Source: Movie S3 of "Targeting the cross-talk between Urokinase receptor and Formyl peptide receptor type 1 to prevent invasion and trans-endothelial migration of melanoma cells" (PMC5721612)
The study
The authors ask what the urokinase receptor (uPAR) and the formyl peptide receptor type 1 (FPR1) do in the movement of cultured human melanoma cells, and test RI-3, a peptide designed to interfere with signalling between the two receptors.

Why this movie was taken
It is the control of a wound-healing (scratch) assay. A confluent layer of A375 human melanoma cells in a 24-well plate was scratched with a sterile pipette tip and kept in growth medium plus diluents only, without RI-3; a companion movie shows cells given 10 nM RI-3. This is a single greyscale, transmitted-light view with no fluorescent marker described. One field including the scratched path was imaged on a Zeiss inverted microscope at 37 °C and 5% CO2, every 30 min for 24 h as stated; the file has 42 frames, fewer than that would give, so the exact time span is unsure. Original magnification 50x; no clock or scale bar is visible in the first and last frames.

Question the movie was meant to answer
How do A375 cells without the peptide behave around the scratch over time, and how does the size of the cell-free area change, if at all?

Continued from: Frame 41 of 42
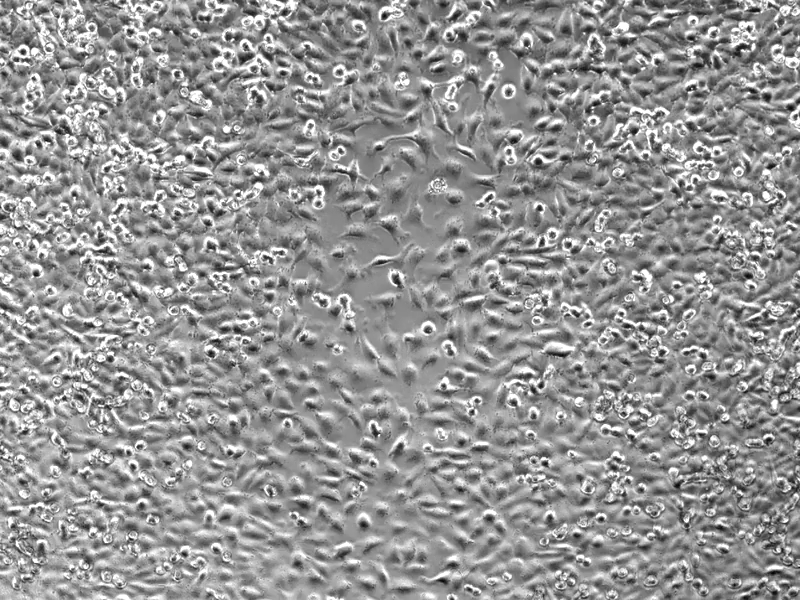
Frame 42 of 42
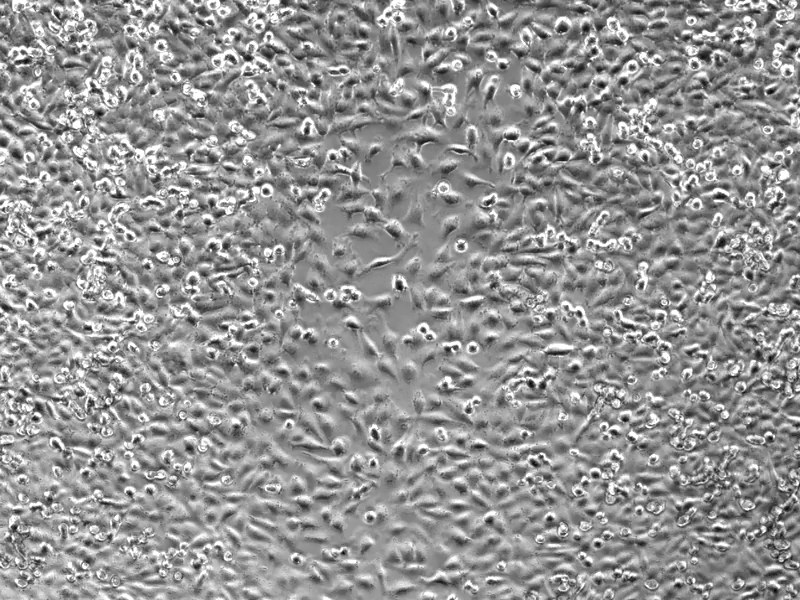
A375 cells keep dividing and rearranging in the thin centre of the wound, with no measurable net closure over this last interval. Below the middle pocket, a bright round cell becomes two touching round cells, consistent with another mitosis, while a flat cell beside the upper opening rounds up and may follow. The ragged, lobed cell in the middle pocket now sits among several small bright bodies, so its division remains unconfirmed and fragmentation is possible. The granular cell is now a smaller, smoother round body, as expected of a cell that has blebbed and shrunk in death, though only a marker could prove it. Toward the upper end, spread cells partly recover the reopened patch, whereas bare substrate persists around the spindle-shaped cell in the middle.

Overall, untreated cells reduced a continuous gap to scattered pockets by loosely cohesive migration, with division adding cells at the fronts and inside the wound. This shows their closing capacity, but uPAR–FPR1's contribution requires comparison with RI-3, and proliferation must be separated from motility.

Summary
A375 melanoma cells close this wound by crawling into it as loosely joined individuals, with division adding cells at the fronts and inside the gap. Times assume 30 min per frame, so frame 42 is about 20.5 h (24 h if the frames span the stated day). At 0 h bare substrate covers 36% of the field. By 3 h (frame 7) both margins have moved one to two cell widths, with flat skirts ahead of the cell bodies, probably lamellipodia gripping through new adhesions. Advance stays steady to about 10.5 h (frame 22), and the bare area is halved by 8.5 h (frame 18). Leaders detach, change shape and rejoin, and stragglers are absorbed. Already by about 5 h (frame 11) a rounded cell at the front becomes a doublet and then re-spreads, and more follow throughout. Closure slows once the fronts interdigitate: they meet in places by 15.5 h (frame 32), with 5% still bare. By the end, cells cover most of the wound, sparsely in its centre, while small pockets open and shrink.

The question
Without RI-3, A375 cells on both sides move into the scratch, and the cell-free area falls strongly: 36% of the field (frame 1), 17% (frame 18), 11% (frame 25), 5% in separate pockets (frame 32) and about 1–3% at frame 42. Closure is therefore nearly, not fully, complete. The cells migrate loosely, divide and re-spread, with local reopening late on. The movie answers the descriptive question clearly, although absolute speed is uncertain without a clock or scale bar. It answers the wider question only partly. In the companion film with RI-3, the area falls from 37% to 6% over the same 42 frames and halves at about frame 22, so it closes more slowly. But another untreated A375 film of the study closes only about two-thirds of its gap in 40 frames and then nearly stalls, so fields differ by more than this effect. Single fields cannot show that uPAR–FPR1 drives movement, or separate migration from proliferation.

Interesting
First, stragglers may seed closure. The upper and lower thirds of the wound close together, while the middle closes last (7% bare at frame 34, against 2–3% elsewhere); it began with the smallest area of attached stragglers, but also slightly the widest. Some bodies settled in after the scratch, so not all are survivors. Confidence is low, from one field. Compare washed scratches with removable inserts, using a viability dye.

Second, divisions are conspicuous beside and inside the remaining space, perhaps because free area releases cells from crowding. Doublets are convincing, but enrichment is uncertain because mitoses are harder to see in dense sheets. Map EdU or FUCCI signal by distance from the edge, and repeat with division blocked.

Third, one detached leader can be followed to its probable death. It travels mostly along the wound, appears to pick up a piece of debris at frame 32, spreads, rounds up with granules attached at frame 37, stays round for about three frames and then blebs and shrinks. The debris may have hindered division, or the two may be unrelated. Confidence is moderate for the sequence and low for the cause, from one cell. Track many leaders with labelled debris, a histone marker and a caspase reporter.

